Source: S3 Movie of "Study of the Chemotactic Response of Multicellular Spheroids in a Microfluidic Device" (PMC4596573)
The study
The authors build an SU-8 microfluidic device with a central chamber (1000 µm wide, 300 µm high) between two lateral channels, embed tumour cell spheroids or single cells in collagen in the chamber, and film them while different media fill the two channels.

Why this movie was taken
It tests a human glioblastoma line, U-87 MG, in the device. One spheroid, made from about 2000 cells by hanging drop (mean diameter 236 µm for this line) and washed free of serum, sits in 1.5 mg/ml collagen type I. The channel on the right carries medium with 1% fetal bovine serum (FBS), the one on the left serum-free medium, as labelled. Rows of pillars separate the chamber from the channels. Single brightfield panel, no fluorescent marker, 37°C and 5% CO2. Images every 5 min; the printed clock runs from 09:00 to 21:55, read as hours:minutes. No scale bar is seen in the frames supplied.

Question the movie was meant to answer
How do the spheroid and its cells behave over time when serum is supplied from one side only, and does direction matter?

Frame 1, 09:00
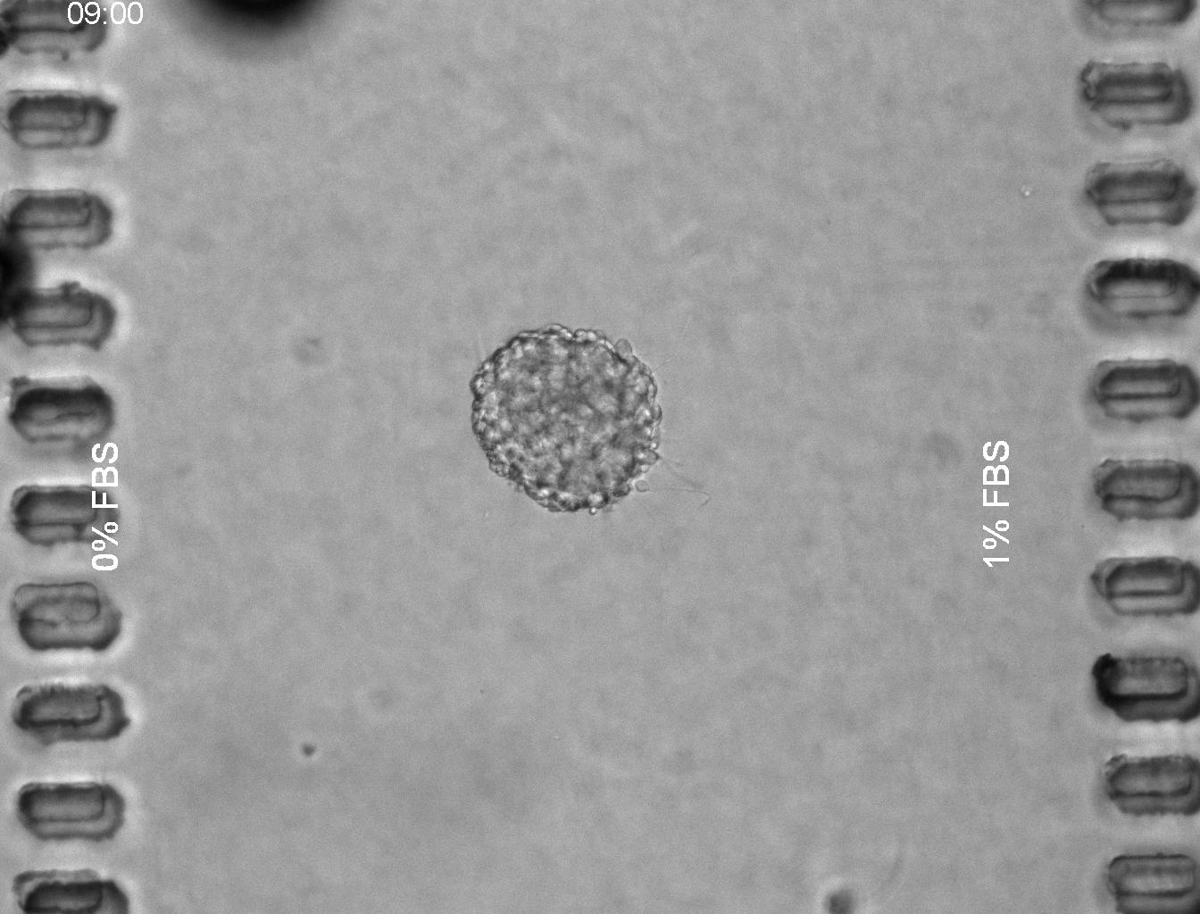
The system is a small avascular tumour model: U-87 MG glioblastoma cells held together by cell-cell contacts and the matrix they secrete, surrounded by a collagen I network. In other work, these cells invade by extending thin actin-rich protrusions, gripping fibres through integrins, and pulling with actomyosin while proteases widen the path. Serum carries motility signals such as lysophosphatidic acid and PDGF. Supplied from one channel, these should diffuse between the pillars and form a gradient, reaching the two faces of the spheroid at different levels; large carriers such as albumin probably need hours to cross. The experiment asks whether cells leave preferentially toward serum, or whether serum simply makes them more motile in all directions.

At this point the spheroid is compact and almost round, and invasion has not clearly begun. Its rim is scalloped by rounded surface cells. A few blurred bodies already lie in the gel, including one toward the serum-free channel and one at the lower edge of the view; they may be stray cells or debris, since no trail links them to the spheroid. A few hair-thin lines run from the lower serum-facing edge, and a shorter, fainter one stands at the upper serum-free edge; they could be early protrusions, or collagen strands or stray fibre, and only their later behaviour can tell. The spheroid sits slightly nearer the serum-free channel. Brightfield cannot show the gradient, so its state here is unknown.

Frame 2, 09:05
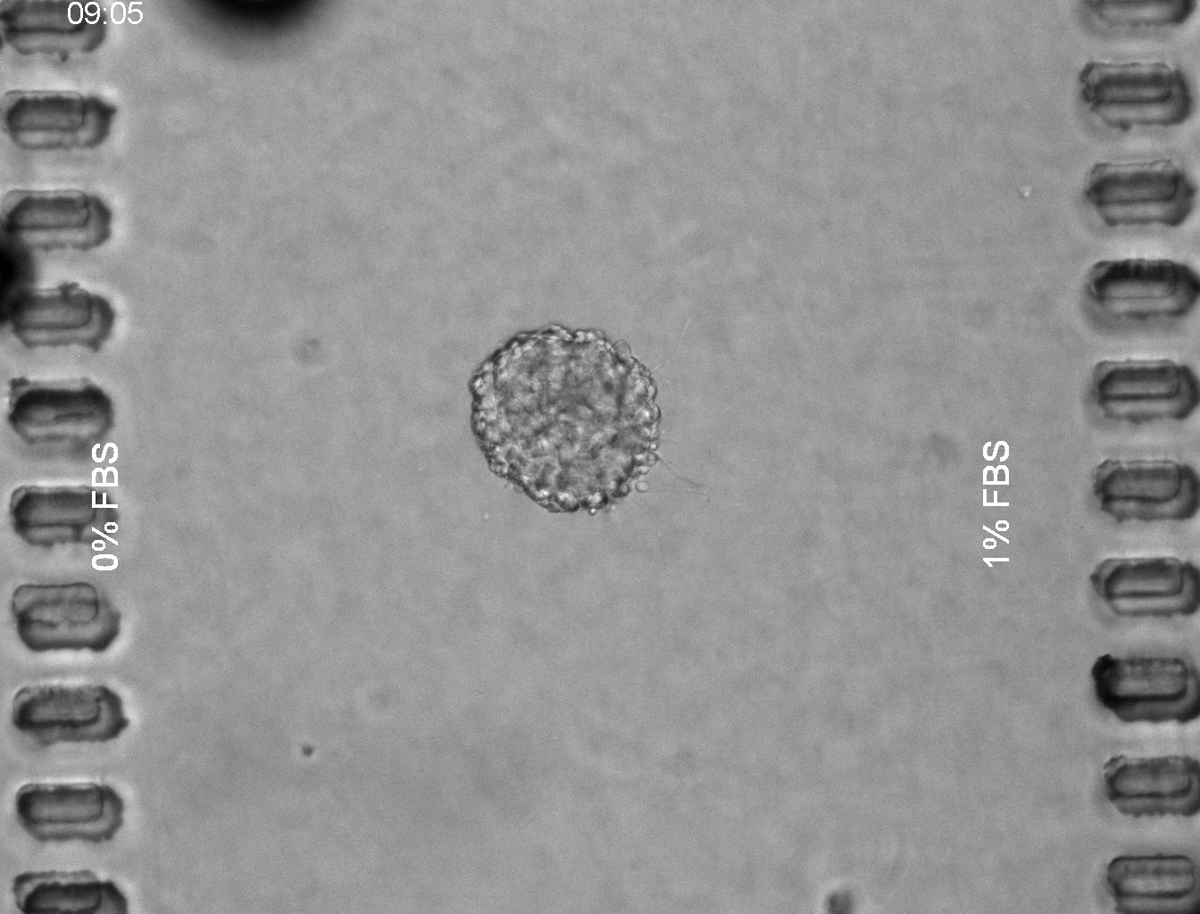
The spheroid has not measurably changed in five minutes. It keeps its compact, rounded outline and scalloped rim, and no cell has entered the gel on either the serum or the serum-free side. That is expected if invasion is limited by slow steps: surface cells must loosen contacts with their neighbours, engage collagen and build traction. In other 3D collagen work, glioma cells typically advance at micrometres to tens of micrometres per hour, so even a motile cell would barely shift here.

The hair-thin lines at the lower serum-facing edge persist, but look fainter and lie slightly differently. Cell protrusions can extend or bend within minutes, and a loose fibre could also flex; however, the pillars also look altered, so a small focus shift could explain it. The lines therefore cannot yet be called a response to serum, and this interval serves mainly as a baseline.

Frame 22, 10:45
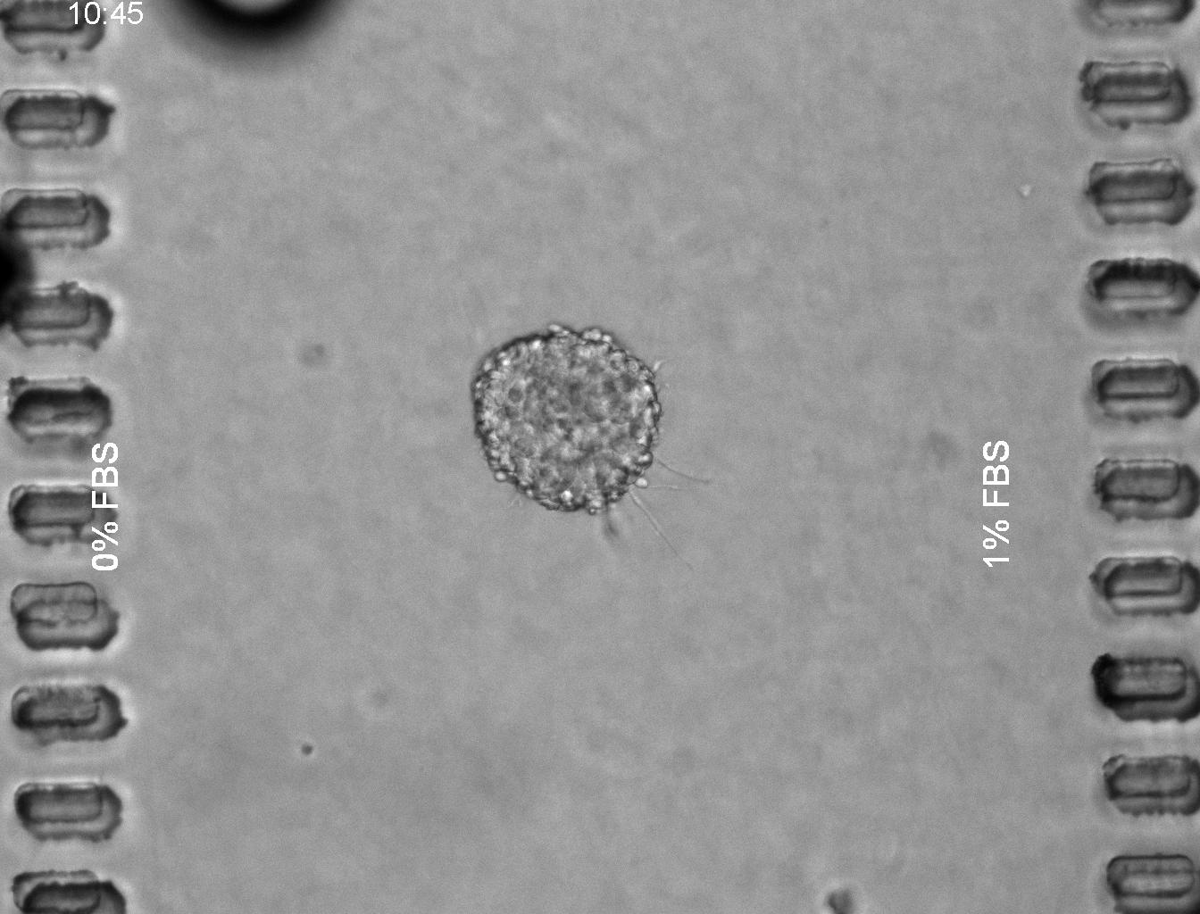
Surface cells have begun to probe the collagen, the usual first step of invasion, while the spheroid body keeps its size and its tightly packed rim. New thin processes fan out from the lower serum-facing edge beside the original lines, which stay anchored at the same places; the longest has lengthened steadily since a faint start soon after 09:05. Their growth from the rim makes cell protrusions the better reading of the lines I left open earlier, although collagen strands pulled taut by the cells could contribute. Such processes are probably actin-driven and test fibres through integrins before a cell body commits. From about 10:10 a broad, out-of-focus body also pushes out at the bottom of the rim; its width suits a whole emerging cell better than a process. No cell body has clearly detached yet.

The serum-free side is also active. From about 10:35 a faint, out-of-focus body stands just off its upper rim with a thin process ahead of it, and short spikes appear at its lower rim and on the upper serum-facing rim. The most and longest processes are still on the serum-facing side, but they cluster in one sector and point obliquely, so a local patch of active cells or aligned collagen could explain them as well as chemotaxis.

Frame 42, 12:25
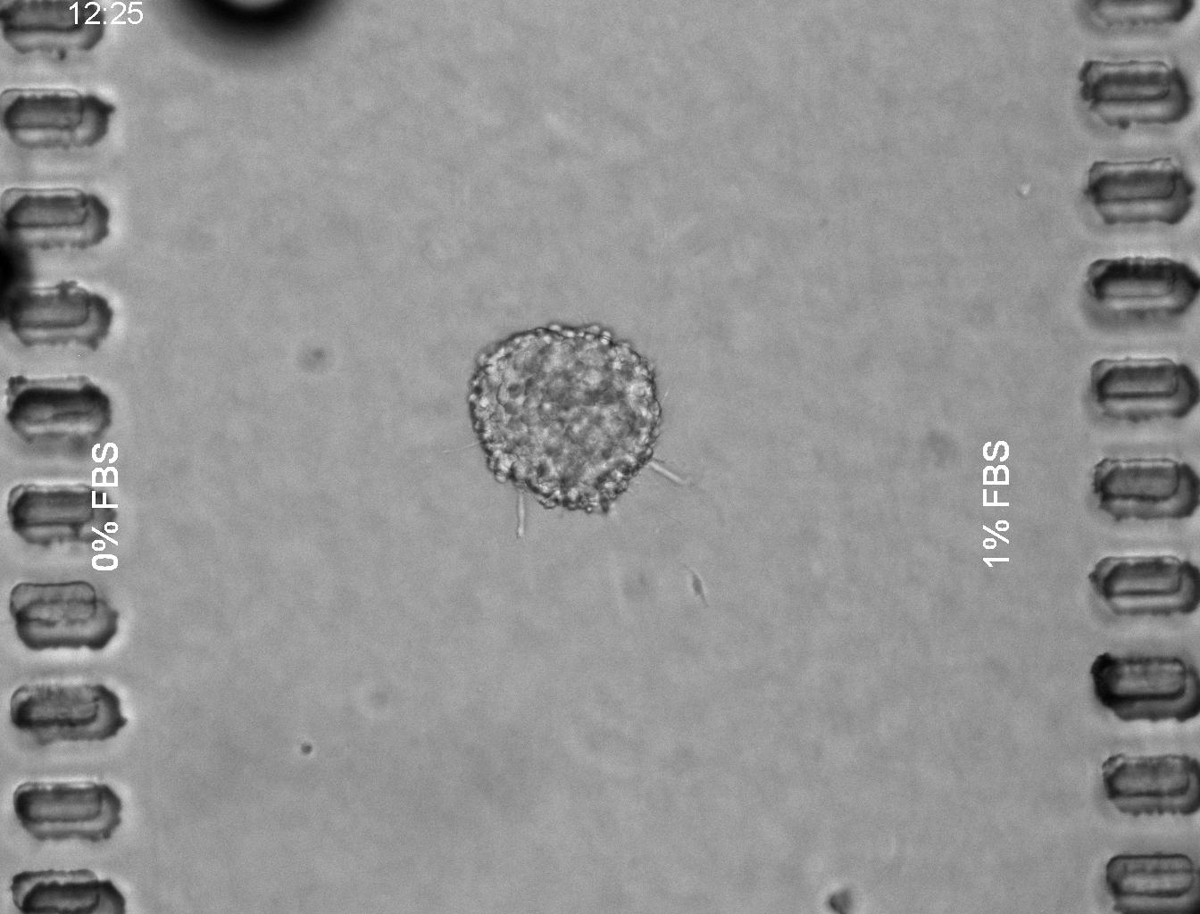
The first cells have left the spheroid, moving from probing to invasion, and they leave from both sides. One surface cell at the lower serum-facing rim emerged along the line of the longest process, sat free in the gel by 11:20 with a leading process still ahead, and then slowed, shortening and re-elongating by 12:25. This fast-then-slow advance suggests that a process anchors first, then actomyosin contraction pulls the nucleus and rear forward, as in other glioma migration. That path makes a protrusion, not a passive collagen strand, the better reading of that line.

The out-of-focus cell at the bottom detaches at about the same time and drifts slowly outward. On the upper serum-free side, the faint body at the rim disappears by about 11:10 and a blurred body lies free in the gel by 11:25, then moves farther out by 12:25. It is probably the same cell, although it is out of focus throughout.

Other cells are still recruiting: serum-facing processes thicken into a spindle, while a new one on the lower serum-free half lengthens to about 12:10, then shortens and thickens. The two lower escapees head mostly along the chamber and only slightly toward serum, and the third leaves the opposite side, so early release does not separate chemotaxis from general motility. The unchanged core indicates single-cell escape, not collective spreading.

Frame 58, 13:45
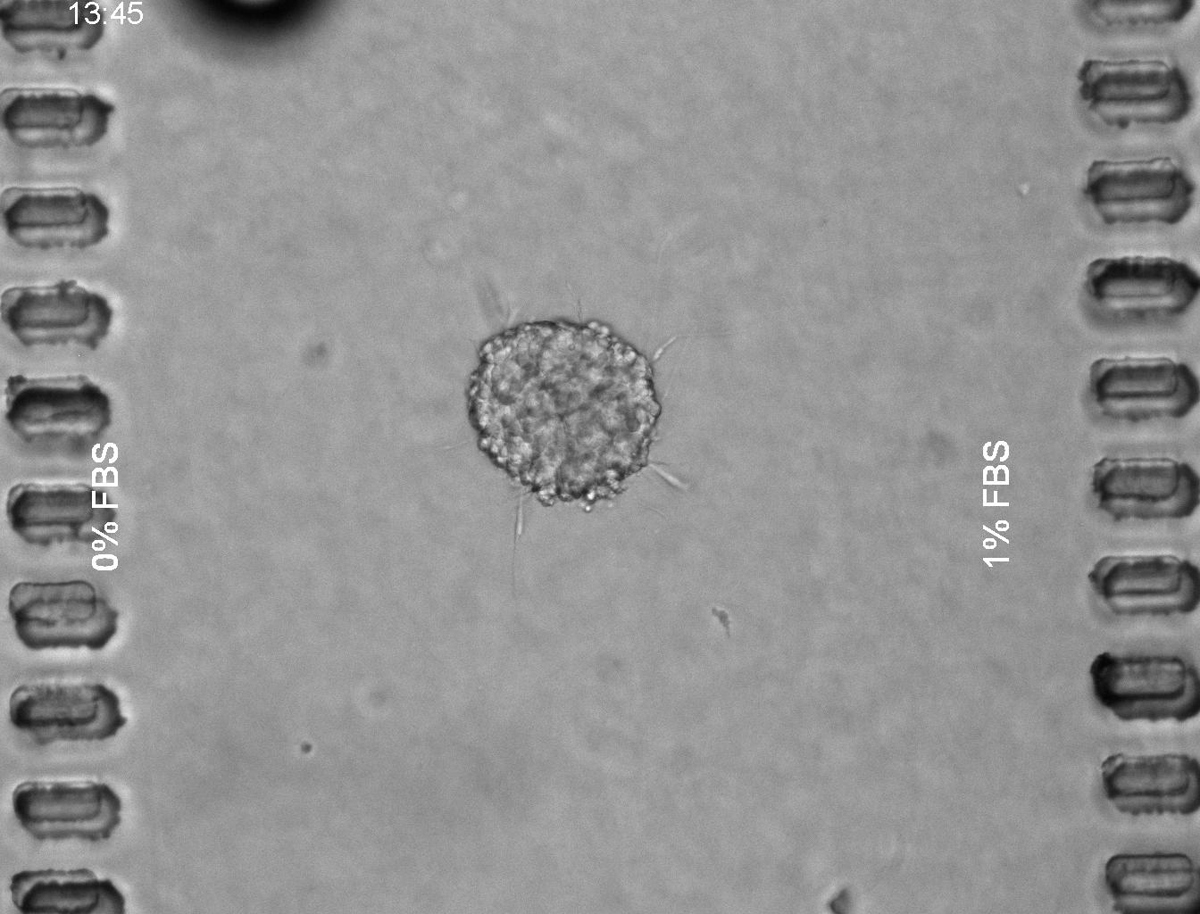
Invasion is spreading around the rim, with more surface cells now probing the collagen. A new process emerges on the upper serum-facing side by about 13:05, lengthens and tilts outward. On the upper serum-free side, a faint out-of-focus body appears just off the rim from about 13:05 and becomes broad and elongated by 13:45, so another cell is probably emerging there above or below the focal plane. The lower serum-free cell now sends out a much longer, hair-thin process, while the serum-facing spindle still has its rear at the rim.

The escaped cell moves in steps. Its body shortens and advances by 12:40, stays compact until about 13:05, re-extends a process by 13:30, then draws its body forward again, still obliquely toward serum. This fits the cycle of protrusion, adhesion and contraction proposed earlier. Its out-of-focus neighbour stays put until about 13:05, stretches, then jumps roughly 80 µm along the chamber by 13:45, ending slightly farther from serum. Two cells from the same sector thus choose different directions.

This, with outgrowth on both sides, weakens the early serum-facing bias and favours general motility, perhaps from serum factors spreading past the spheroid or from the cells' intrinsic invasiveness. Without a serum-free control, these remain inseparable.

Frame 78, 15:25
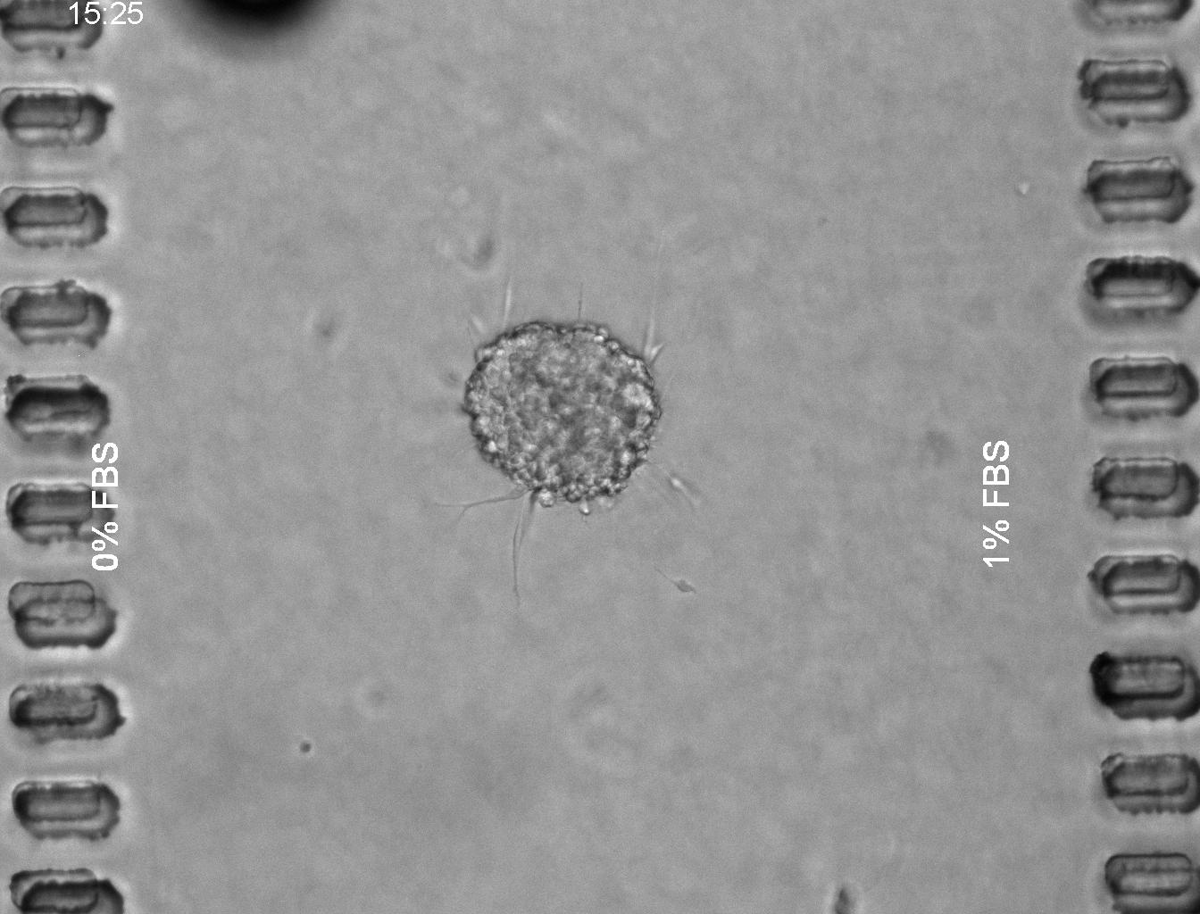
Invasion now runs in all directions, and the leading escapee has turned back from serum. That cell hardly moved until about 14:20, grew a process on its inner side by 14:35, then drew its body about 50 µm along it by 15:25, back toward the spheroid and the serum-free side. The old rear became the front, probably through a swap of Rac-driven protrusion and Rho-driven contraction. A strong, stable serum gradient should oppose this, so local collagen cues or random repolarisation fit better. The out-of-focus cell beside it keeps moving outward along the chamber, and slightly away from serum.

The serum-facing spindle draws its body clear of the rim by 14:35, rounds up, pauses, then re-elongates by 15:25, as expected if its rear adhesions released before new ones formed.

On the lower serum-free side, cells send a second process toward the serum-free channel, branching near its tip. The out-of-focus cell at the upper serum-free rim separates by about 13:50 and moves outward, while two more cells bulge from the rim behind it and processes lengthen along the top. By 15:15 dark, blurred bodies also begin to push out of the rim that faces the serum-free channel directly. The core keeps its size, consistent with continued single-cell escape.

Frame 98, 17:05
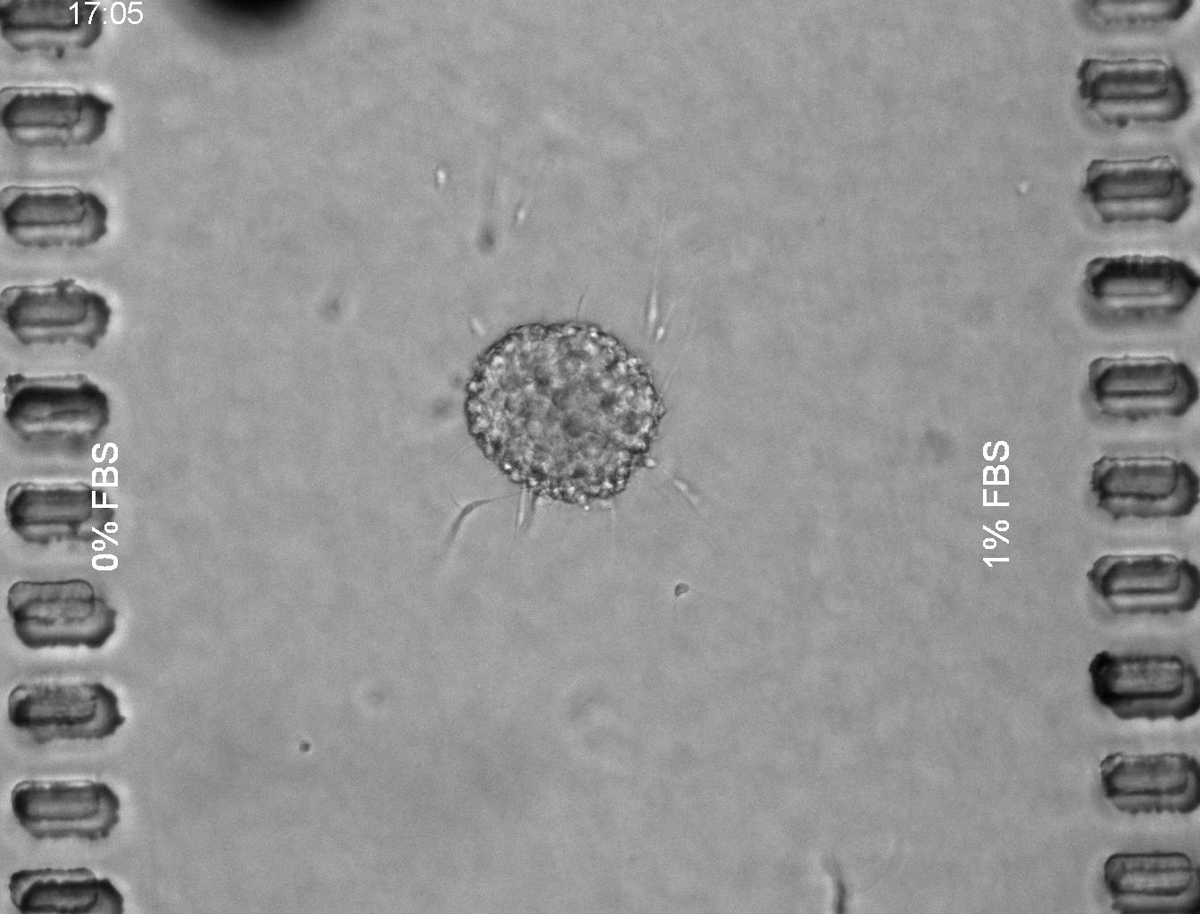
Invasion accelerates most on the upper serum-free half, where a spindle cell clears the rim at about 15:35, moves about a third of a spheroid diameter outward by 16:30, then shortens and nearly stops. Farther out, a bright cell sharpens by 16:05 where a blurred body had waited since about 12:25. It is therefore probably the early serum-free escapee coming into focus, not a new release, and it moves outward along the chamber by 16:35 before stopping.

Other sectors also release cells. The upper serum-facing spindle draws its body off the rim, and a blurred cell separates toward the serum-free channel. On the lower serum-free side, the branched process swings downward and thickens as cell material moves into it, while its long hair-thin neighbour retracts, probably because its adhesions failed to stabilise. A new cell bulges from the serum-facing rim behind the earlier spindle, perhaps using the opened collagen track.

The leading escapee rounds up and barely moves, so its reversal looks like brief repolarisation, not sustained migration away from serum. The mostly radial exits favour general motility or cues from the spheroid itself over chemotaxis toward the channel. In melanoma, cells break down serum lysophosphatidic acid and so create outward gradients that drive dispersal [PMC4196730]; whether this spheroid does so is a guess.

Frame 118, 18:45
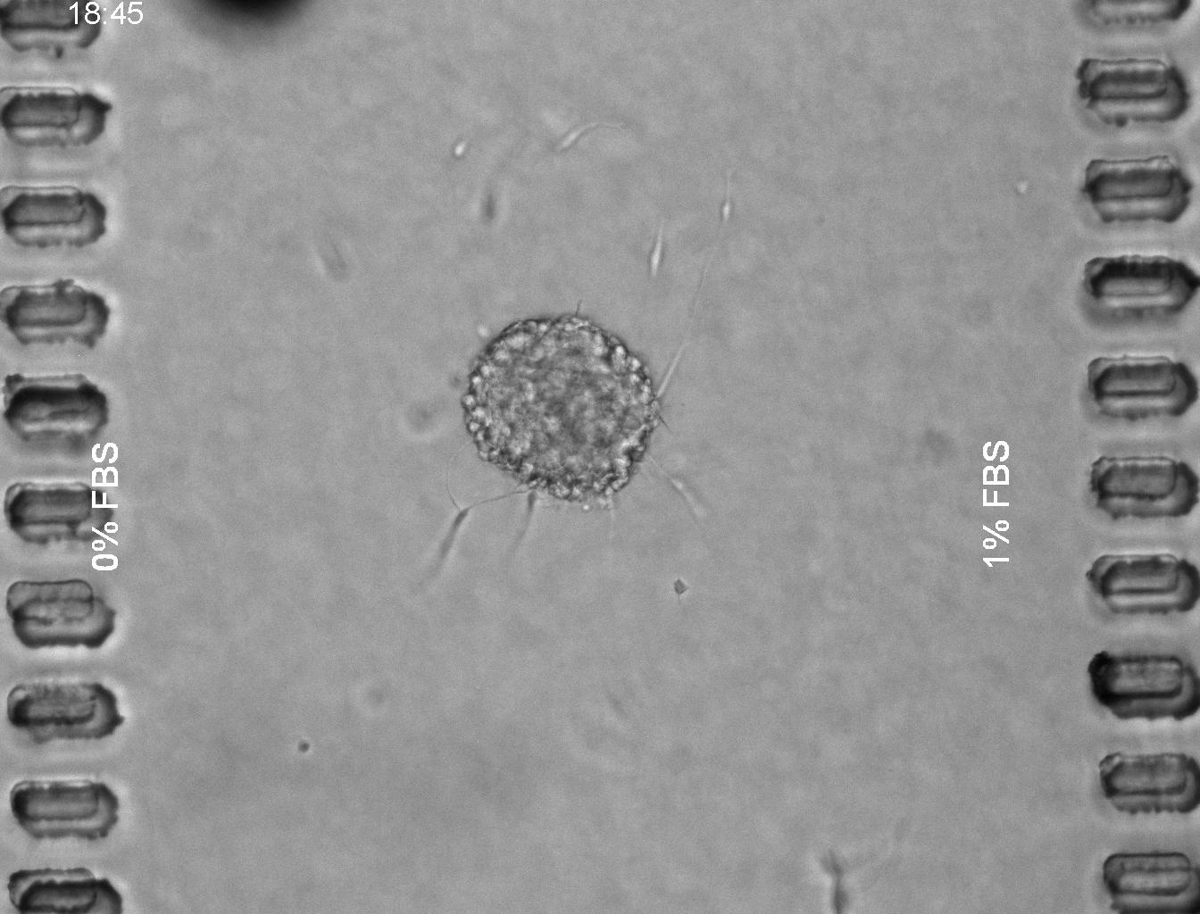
Invasion is now fastest at the upper serum-facing rim, where a second cell frees itself by about 17:55, then covers over half a spheroid diameter in 50 minutes, passing the first spindle, which moves more slowly. Another surface cell, farther round toward serum, already holds out a thin process by about 17:15, before the fast cell gets there. The fast cell starts on its own oblique line, meets the tip of this lengthening process at about 18:20–18:25, then turns more steeply outward. The two routes converge, probably on a shared collagen fibre or by contact; the rim cell is not simply following a track that the fast cell opened, although part of the line by 18:45 could be the fast cell's tail.

The upper serum-free spindle restarts at about 17:40 and travels nearly half a spheroid diameter outward and toward serum, its leading process curving to the serum side by 18:45. These two paths suit weak chemotaxis, but fibre guidance fits too: a blurred cell near the serum-free channel moves along the chamber, and the lower serum-free cell draws its body outward while a thin tail still tethers it to the rim. The first escapee and the serum-facing spindle barely move, which argues against a uniform pull by serum, while the out-of-focus lower cell turns and shifts modestly toward serum. The bulge behind the earlier spindle recedes by about 17:15, so it was not an escape.

